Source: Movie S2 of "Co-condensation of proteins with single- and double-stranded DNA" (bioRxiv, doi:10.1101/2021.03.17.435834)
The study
The authors hold single DNA molecules in optical tweezers, expose them to the purified prion-like protein Fused-in-Sarcoma (FUS), and image the protein by scanning confocal microscopy while controlling how far the DNA is stretched. This is an in vitro assay; there are no cells.

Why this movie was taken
It tests repeated stretching. One lambda phage DNA molecule (contour length about 16.5 µm) is tethered between two streptavidin-coated polystyrene beads in a channel with 100 nM FUS-EGFP. The bead distance is raised beyond the contour length (overstretching; 17 to 21 µm at 0.1 µm/s in the text), lowered again, then raised again. Overstretching peels one strand off the other from free ends and nicks, giving slack single-stranded DNA; relaxing removes it. Single panel, greyscale: brightness reports FUS-EGFP. The DNA itself is not labelled. Beads are about 4 µm across, which gives the scale. A clock in seconds is printed at top left and reaches 116 s.

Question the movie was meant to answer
How is FUS distributed along the DNA as the molecule is repeatedly overstretched and relaxed, and how do the cycles compare?

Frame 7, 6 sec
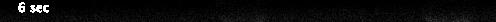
FUS is an RNA- and DNA-binding protein with RNA-recognition motifs, a zinc finger and RGG repeats that contact nucleic acid, and a prion-like low-complexity domain that lets FUS molecules attract one another. Here, purified FUS-EGFP at 100 nM can exchange between solution and one lambda DNA held between two beads. At modest tension, the DNA is a double helix with little slack. Pulled past its contour length, it gives up base pairing. One strand peels back from nicks or free ends and relaxes into a floppy coil, while the other carries the load. Each cycle therefore offers FUS three substrates: duplex, stretched single strand and slack single strand. In bulk binding assays FUS binds single-stranded DNA about four times more tightly than duplex of the same length (PMC4551922). Relaxing should let the strands re-pair and remove the first two. The experiment asks where FUS gathers on them, whether it leaves on re-pairing, and whether the next stretch repeats the pattern.

At 6 s, FUS is probably just arriving. Signal is absent at the start of this scan and climbs steadily toward its end, across the open solution and at the bead rims, so free protein is most likely flowing in, although a shutter opening would look similar. No line marks the DNA yet, but the tether's level was scanned before much protein had arrived, so this frame cannot exclude sparse FUS binding.

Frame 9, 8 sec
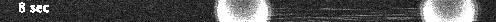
FUS-EGFP has reached the tethered DNA, most likely because the beads entered the protein channel. At 7 s, as the bead rims first appear faintly, FUS already marks a faint straight line between them, so it binds within about a second of arriving. By 8 s the rims are saturated and the solution signal is more than three times higher. FUS is evidently sticking to the bead surfaces. A change in illumination or detector gain could contribute to the jump.

At 8 s FUS marks several thin, broken streaks rather than one line. Scaled to the 4 µm bead rims, which are still resolved here, the surface-to-surface gap is roughly 16 µm, at or just below the 16.5 µm contour length, so the DNA should be nearly straight duplex under low to moderate tension. The simplest explanation is one molecule being pushed sideways by up to about a micron, by flow or by the channel transfer, and crossing successive scan lines; a sideways bow of that size needs little spare length. Extra tethers are less likely but not excluded. FUS therefore binds double-stranded DNA before any overstretching, though the streaks cannot map its distribution.

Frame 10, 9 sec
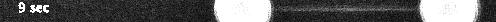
FUS-EGFP now marks the tether as one faint, nearly straight line running from bead to bead, replacing the scattered streaks of a second earlier and returning to the line first seen at 7 s. This supports a single DNA molecule that was pushed sideways, although several tethers drawn together would look similar. The bead spacing has barely changed, so stretching did not straighten it. More likely the flow or channel-transfer disturbance has subsided. With the gap still close to the contour length and not beyond it, the DNA should be duplex with little slack, so this is probably FUS bound to double-stranded DNA before overstretching. The line is slightly brighter near its middle, which may reflect uneven binding or simply which part of a moving molecule the scan caught.

FUS keeps loading onto the bead surfaces much faster than onto the DNA: the bead interiors, still grey at 8 s, are now saturated, probably with out-of-focus light from the coated surfaces.

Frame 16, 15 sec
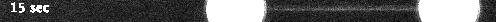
The DNA is now being drawn out as duplex, with FUS-EGFP already bound along it. From about 11 s one bead moves steadily away while the other stays put, widening the gap by roughly 0.6 µm at about 0.17 µm/s by the printed clock, somewhat faster than the stated 0.1 µm/s. This is the start of the first stretch. It begins near the contour length, so the gap is now about 16.5 to 17 µm: thermal slack is used up and force should be rising on an intact double helix, but no strand peeling is visible.

FUS stays spread in one thin, faint line with no persistent punctum, and its brightness does not clearly rise over these six seconds. Binding to duplex may be slow, or may have reached an early plateau with rapid exchange; this interval cannot tell which. The extra brightness at mid-tether is no larger than the frame-to-frame flicker, so it is weak evidence for a preferred site.

The beads' saturated outlines broaden slightly, suggesting FUS is still accumulating on their surfaces; this glow hides about the last micron of DNA at each bead.

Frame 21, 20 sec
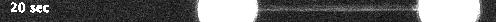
The DNA is now being stretched past its contour length, and FUS-EGFP still covers it as a thin, continuous coat. The moving bead recedes steadily by another 0.8 µm or so, while its partner stays put, bringing the gap to about 17 to 18 µm. Thermal bends are gone at this length, so the work goes into stretching the helix itself, and force should be approaching the 60 to 70 pN at which DNA overstretches (PMC4081069). FUS shows no break in the line along the span.

The coat is about a tenth to a quarter brighter than at 10 to 15 s, more than its scatter, so FUS is still loading. The solution signal rises by a similar fraction, so growing protein supply around the tether may explain much of it.

Where the tether meets the stationary bead, FUS shows a small bright tip at 19 and 20 s. It could be protein collecting on strand that has begun to peel near the DNA end, which is plausible at this extension, but bead glow could also produce it. Persistence and growth over further stretching would be the test.

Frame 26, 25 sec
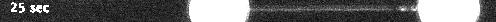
FUS is now concentrating on DNA within about 3 µm of the stationary bead, probably because strand peeling has started there. The tip seen at 20 s has passed my test: FUS brightens this stretch at 21 to 23 s, then resolves into two persistent spots, one at the edge of the bead's glow and one about a micron further in, by 24 to 25 s. At 24 s a short gap, under a micron long, also opens just inward of the inner spot, where FUS falls to about half the level of the coat. The rest of the tether keeps its thin, even coat, so this is local recruitment and local thinning side by side.

The likely substrate of the spots is slack single strand, which coils and offers many FUS sites close together; the dim gap is probably the complementary strand under tension. FUS between the two spots stays at least as bright as the coat, so that part need not be tensed strand. Clustering on duplex, or a captured aggregate, remains possible.

The moving bead keeps receding without pause and the gap is about 18 to 19 µm, well past the contour length, so peeling is expected here.

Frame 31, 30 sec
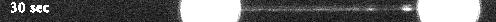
Peeling near the stationary bead is probably extending, and FUS is sorting into two states as it does. The two spots beside that bead draw together over 25 to 27 s, and from 28 s FUS forms one compact, brighter punctum just off the bead's glow. Slack single strands could be recoiling together, with FUS-FUS attraction helping to condense them, though random coil motion could also bring them together.

Inward of the punctum, the dim gap widens to about 2.2 µm by 30 s as the coat's edge retreats, while the moving bead keeps receding. FUS does not vanish there: it stays as a continuous line at roughly 55 to 60% of the coat's brightness. This is probably tensed single strand, and since a stretched strand has its bases spaced about 1.7 times further apart than duplex base pairs, thinner FUS per micron is expected without weaker binding. The coat's edge itself brightens slightly from about 27 s and travels inward with the edge; this may be a freshly peeled coil at the advancing fork, though still only about half again as bright as the coat. Forks moving apart from an internal nick could explain both sites of accumulation.

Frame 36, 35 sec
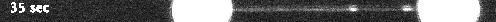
Peeling is now advancing into the duplex, and FUS appears to be collecting in the strand it releases. The faint brightening at the coat's edge becomes a distinct spot, brightens clearly by 32 s and comes to rival the bead-side punctum. It barely moves from 30 to 31 s, runs inward until about 34 s, then slows; such uneven progress is plausible for a fork crossing sequences of differing stability.

The spot travels about twice as far as the receding bead, 1.8 µm against 0.9 µm. A particle fixed on uniformly stretching DNA would lag behind that bead. The FUS-coated stretch shortens by roughly half the length gained by the dim stretch, a ratio independent of the scale and, within error, compatible with the lengthening of up to 70% reported for overstretched DNA (PMC4081069). The dim stretch is therefore probably tensed single strand with a thin FUS coat, while the growing punctum is slack strand condensing with FUS.

The bead-side punctum stays put, perhaps a coil whose fork has stalled. A sliding aggregate is now less likely.

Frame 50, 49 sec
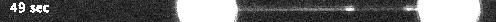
The DNA has passed its maximum stretch and begun to relax, but FUS shows no clear sign yet of leaving the peeled strand. The receding bead stops by about 36 s at a gap of about 20 to 21 µm. The inner punctum nonetheless creeps a further 0.6 to 0.7 µm into the coated DNA by about 43 s, then stalls, and the bead-side punctum shifts about 0.2 µm toward its bead. Peeling probably continues at both forks at fixed extension, because each released stretch lengthens the load-bearing strand and lowers tension until the forks stall.

From about 45 s the bead returns toward its partner, and the inner punctum drifts back about half as far. The FUS-coated stretch shortens by about 2% rather than lengthening, and the dim stretch by about 6%. This suggests elastic recoil of the whole tether, softer in the single strand, rather than re-pairing, which can be delayed after peeling (PMC4081069); FUS holding the slack strand could add to any delay. Both puncta stay compact and bright. The bead-side spot's smear toward the bead lasts from about 44 s and follows its small shift, and it begins to dim slightly.

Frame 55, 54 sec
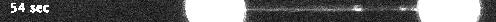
Re-pairing now probably begins in earnest as relaxation continues, mainly at the fork near the stationary bead. Both FUS puncta hold nearly still to 50 s. The inner one then moves with the returning bead, and from about 52 s the bead-side one moves inward to meet it. By 54 s the dim, probably single-stranded stretch between them has lost about a quarter of its length, roughly 1.4 µm, while the tether beyond the bead-side punctum has gained about 0.6 µm and carries FUS. Elastic recoil or FUS-FUS attraction alone could shorten the dim stretch, but neither easily explains that gain as tension falls; long single strand zipping into shorter duplex does.

The main coat keeps its length, so any re-pairing at the inner fork is small or offset by recoil. The bead-side punctum steadily weakens from 52 s and by 54 s holds about half the FUS it held at 50 s, as expected if it is giving up strand and FUS together, while the inner punctum keeps its brightness.

Its movement favours two forks flanking an internal nick over a coil tethered at the DNA's end.

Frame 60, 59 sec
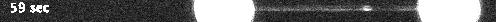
The outer fork has probably re-paired, and FUS has let go of the slack strand it was holding there. The bead-side punctum, already fading, is only a faint remnant at 55 s and gone by 56 s. In its place FUS lines the DNA next to the stationary bead as a thin, faint coat about 2 µm long outside the bead's glow, which resembles the duplex coat elsewhere. No spot crosses the dim stretch and the remaining punctum does not jump in brightness, so dissolution is likelier than fusion. Such a rapid loss suggests a reversible condensate that depends on the slack strand, not a fixed aggregate.

The inner punctum behaves differently: FUS stays compact and bright there, travelling with the returning bead while the main coat barely changes length. Its slack strand has probably not re-paired much, perhaps because of a longer peeled segment or FUS cohesion. The dim, probably single-stranded stretch has nonetheless shrunk to between half and three-quarters of its 54 s length, through outer-fork zipping and possibly elastic recoil.

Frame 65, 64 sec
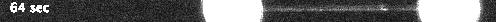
The inner fork now appears to be re-pairing, so FUS is losing the slack strand that held its last condensate. Until about 61 s the inner punctum roughly keeps pace with the returning bead. It then moves toward the stationary bead roughly twice as fast, and FUS lines the DNA left behind it. The main coat gains about 0.5 µm while the whole tether shortens by a similar amount, so elastic recoil cannot explain it. The stretch beyond the punctum loses about twice what the coat gains, close to the earlier peeling ratio in reverse, as expected if long single strand zips into shorter duplex.

The punctum shrinks as it travels and by 64 s holds about half the FUS it held at 59 s, though it still stands well above the coat, which suggests that FUS disperses as its strand is taken up. The dim gap has at least halved again, but has not clearly closed. FUS cohesion, which I offered as one reason for this punctum's persistence, may delay re-pairing but evidently does not block it.

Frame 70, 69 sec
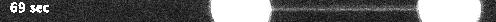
The molecule has probably finished re-pairing, so FUS has lost the slack strand that concentrated it and is back to a thin duplex coat. The last punctum moves roughly another 0.7 µm toward the stationary bead by 65 s while fading, is only a faint remnant at 66 s, and cannot be told from the coat's grain by 67 s. It vanishes about where the bead-side coat began and where the dim gap first opened during the stretch, and FUS now bridges the former gap. This fits two forks meeting at an internal nick, though the nick itself is not visible.

From 67 to 69 s FUS stays evenly spread along a straight tether as the moving bead continues inward, with no lasting bright spot. The gap is back to nearly the contour length. Any FUS cohesion therefore left no resolvable condensate on the re-formed duplex, and the first cycle looks reversible at this resolution. A small FUS cluster or short unpaired stretch could remain undetected. The second stretch will test whether peeling and FUS recruitment restart at the same site.

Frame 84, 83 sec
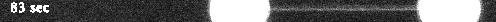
The DNA rests at its shortest extension as re-formed duplex, then begins its second stretch, and FUS stays in the thin coat it wears on double-stranded DNA. The moving bead finishes its approach by about 71 s, holds still until about 81 s, and by 83 s has begun to recede, so far by about 0.3 µm. The resting gap, about 16 µm, is close to the contour length, so tension is low to moderate, with no peeling expected.

FUS remains continuous across the former peeled region, including the DNA beside the stationary bead. Brighter grains near mid-tether around 74 to 76 s do not last and are within flicker. FUS at 100 nM therefore forms no resolvable condensate on duplex held this straight; a companion movie shows it does form one when the ends are brought to about half the contour length. The coat is about 15 to 20% dimmer than at maximum stretch but does not fade further during the pause, so bleaching is not the main cause; the change may come from tension or from the molecule moving in and out of focus.

The second stretch thus starts from a similar but not identical state to the first: the coat is about a third brighter than it was at the same extension at 10 to 14 s, when FUS was still arriving. If condensates return, they will probably have to form anew on freshly peeled strand, though an unresolved FUS remnant or small unpaired stretch could still bias where.

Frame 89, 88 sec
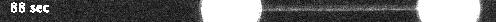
The molecule is still being drawn out as duplex in the second stretch, and FUS-EGFP keeps to its thin coat without condensing. The moving bead recedes steadily by another 0.8 to 0.9 µm, the same pace as in the first stretch, while its partner stays put. FUS remains continuous from bead to bead, including over the section that peeled before, so neither a dim single-stranded stretch nor a lasting punctum has appeared. Brighter grains along the coat change from frame to frame and are within flicker.

A slight bright tip where the tether meets the stationary bead resembles the one that preceded FUS recruitment in the first stretch, but bead glow could equally produce it. No FUS remnant has visibly re-nucleated a condensate so far. That is expected if recruitment depends on slack single strand, which the duplex probably has not yet released. The molecule has gained only about 1.1 µm since the pause, less than the roughly 1.7 µm it gained before FUS first concentrated there.

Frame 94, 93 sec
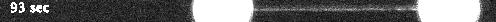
The molecule is still mostly duplex but is probably at the point where strand peeling restarts, and FUS has not yet clearly condensed. The moving bead recedes steadily by another 0.8 to 0.9 µm, making about 2 µm since the pause, slightly more than the gain at which FUS first concentrated in the first stretch. FUS still coats the DNA from bead to bead; a slight dip inward of the bead at 93 s is within flicker, so no dim, single-stranded stretch is established.

The bright tip beside the stationary bead persists and is stronger from 89 s. At 93 s FUS also shows a small spot about 2 µm inward of the bead's glow, near where the first stretch began recruiting it. This could be the first slack strand released at the same weak site, probably a nick, but one frame does not separate it from flicker, and brighter grains elsewhere on the coat are similar. A lasting spot with a dim stretch opening beside it would show that the pattern is repeating.

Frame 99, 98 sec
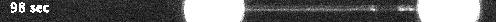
The second stretch has restarted strand peeling near the stationary bead, and FUS is again thinning on the tensed strand while gathering at the edges of the peeled section. This meets the test I set. The small spot at 93 s persists and becomes the inner end of a brightening FUS patch beside that bead. Just inward of it, FUS thins by 95 to 96 s into a dim stretch that widens to about 2 µm by 98 s, probably load-bearing single strand; FUS there stays at roughly half the coat's brightness rather than disappearing.

Most of that widening is on the inner side: the coat's edge retreats faster than the moving bead recedes, as expected of a fork unzipping duplex. FUS brightens at this edge from about 96 s and clearly by 98 s, probably on newly released slack strand.

Similar location and bead travel suggest the same internal nick, with two flanking forks. The order also repeats: a tip beside the bead, then a spot further in, then the dim stretch. The bead-side FUS is still a patch rather than one punctum, as it was at the matching stage of the first stretch.

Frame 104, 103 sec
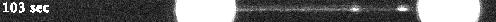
The second stretch is now peeling the duplex steadily, and FUS is condensing on both sides of the peeled section as it did in the first. The spot at the coat's edge persists, brightens and becomes a compact punctum. It moves inward by about 1.8 µm, roughly twice as far as the receding bead. FUS-coated DNA shortens by about 1 µm while the dim, more thinly coated stretch gains 1.6 to 1.9 µm, again close to the 1.7-fold expected if duplex becomes tensed single strand. The advance looks smoother than the first stretch's hesitant run.

Beside the stationary bead, the FUS patch contracts into one bright punctum by about 101 s and then stays put, probably slack strand collapsing with FUS cohesion; the first stretch's two spots merged in the same way. It settles about 0.5 µm further from the bead than in the first stretch, so the outer fork has probably opened less. After similar bead travel, both stretches thus reach nearly the same arrangement, so FUS appears to follow the DNA's mechanical state, with no obvious damage from the first cycle.

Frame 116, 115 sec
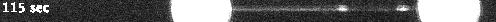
The second stretch has reached its maximum, and peeling goes on for a few seconds before the fork stalls, as it did in the first. The receding bead gains only about 0.5 µm and stops by 106 s. The inner FUS punctum moves about 1.2 µm further into the coated DNA, of which 0.6 to 0.7 µm follows the bead's stop, slowing by 111 s and then holding still. With the ends fixed, each newly peeled segment adds length to the load-bearing strand, so tension probably falls until the fork can no longer open the duplex.

FUS in that punctum is about a quarter fuller by 109 s than at 103 s, plausibly because more slack strand feeds it. The bead-side punctum stays put. Between them FUS forms an even line along about 5 µm of probably tensed single strand, at about half the brightness of the duplex coat, much as at the first maximum.

Both cycles thus end their stretch in nearly the same state, with the puncta each about 0.4 to 0.6 µm nearer the moving bead the second time, so FUS placement appears to depend mainly on DNA structure rather than on history. With the movie about to end, dissolution has been seen only once.

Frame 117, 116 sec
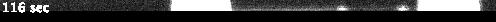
The molecule is still held at its second maximum and FUS has not visibly rearranged. The last scan is incomplete, ending just as it crosses the tether, so the missing half is unrecorded rather than a loss of FUS or DNA. In the part scanned, both puncta and the beads keep their 115 s positions, with the coat on one side of the inner punctum and dimmer FUS between the two. The fork therefore probably remains stalled; the puncta's brightness cannot be compared.

Across the movie, FUS coats duplex thinly, coats the probably tensed single strand at about half that brightness per micron, and condenses where slack strand is probably released. In the first cycle, relaxation dissolved both condensates and restored the coat; the second stretch rebuilt nearly the same pattern near the same site. This supports reversible condensation set by DNA structure, with FUS-FUS attraction a likely but untested contributor. It is one molecule with unlabelled DNA, and the second relaxation is not shown.

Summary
FUS binds nucleic acid and attracts other FUS molecules, so its arrangement can follow DNA structure. FUS-EGFP arrives during the 6 s scan and marks the duplex as a thin line from 7 s, at a bead gap close to the contour length. The first stretch begins at about 11 s. From 21 to 22 s FUS concentrates near the stationary bead, a dim section opens at 24 s, and by 28 to 35 s two puncta flank it. Probably two forks are peeling outward from an internal nick, leaving tensed single strand with a thinner FUS coat and slack strand that condenses with FUS. The inner fork creeps on after the bead stops at about 36 s and stalls by 43 s. Relaxation starts at about 45 s. The bead-side punctum is gone by 56 s, and the inner one retreats faster than the bead from 61 s and disappears by 67 s, probably as the strands re-pair and remove its substrate. The coat then persists on duplex. The second stretch starts after 81 s, restarts peeling at 93 to 98 s, rebuilds both puncta by 103 s and stalls by about 112 s.

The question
FUS coats duplex thinly and evenly, coats probable tensed single strand evenly at about half that brightness per micron, and condenses where slack strand is probably released. Both stretches produce two puncta flanking a dim section after similar bead travel and in the same order. The second advance is smoother, and the puncta end about 0.5 µm nearer the moving bead. Relaxation dissolves the first pair and restores the coat.

The movie answers partly: clearly for FUS placement (25 to 43 s and 98 to 115 s) and for one reversal (52 to 69 s; even coat at 88 s). The second relaxation is not shown, force is not displayed and the DNA is unlabelled, so strand identities are inferred from one molecule.

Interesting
1. FUS lags behind extension. At 64 s the beads are about 1.2 µm closer than when the dim section first opened at 24 s, yet a punctum and a dim section remain. This hysteresis is clear; its cause is not. Peeling alone can show hysteresis in short DNA without FUS (PMC4081069), or FUS may hold the slack strand. Compare force curves and re-pairing delays without FUS, and with FUS lacking its prion-like domain.

2. Tensed single strand is dimmer but not depleted of FUS. It carries 52 to 56% of the duplex coat's signal per micron, close to the 59% expected if each base of the strand held as much FUS as each base pair of duplex and the strand were 1.7 times longer. Counted per nucleotide it would hold more FUS than duplex, in line with the tighter binding to single-stranded DNA in bulk (PMC4551922). So lower base density can explain the dimness without tension weakening binding. Measure FUS on fully single-stranded DNA across forces.

3. The two condensates dissolve in sequence, the bead-side one first. The order is clear but seen once. It could reflect different peeled lengths, local sequence or condensate size. Place nicks at known sites, label the strands, and repeat many cycles; this would also test whether both stretches used one nick.

4. The duplex coat is about 15 to 20% dimmer at rest (72 to 81 s) than at the first maximum, and brightens again in the second stretch, so bleaching is not the cause. Tension may favour binding, or a straighter molecule may stay better in focus. Label the DNA as a reference.

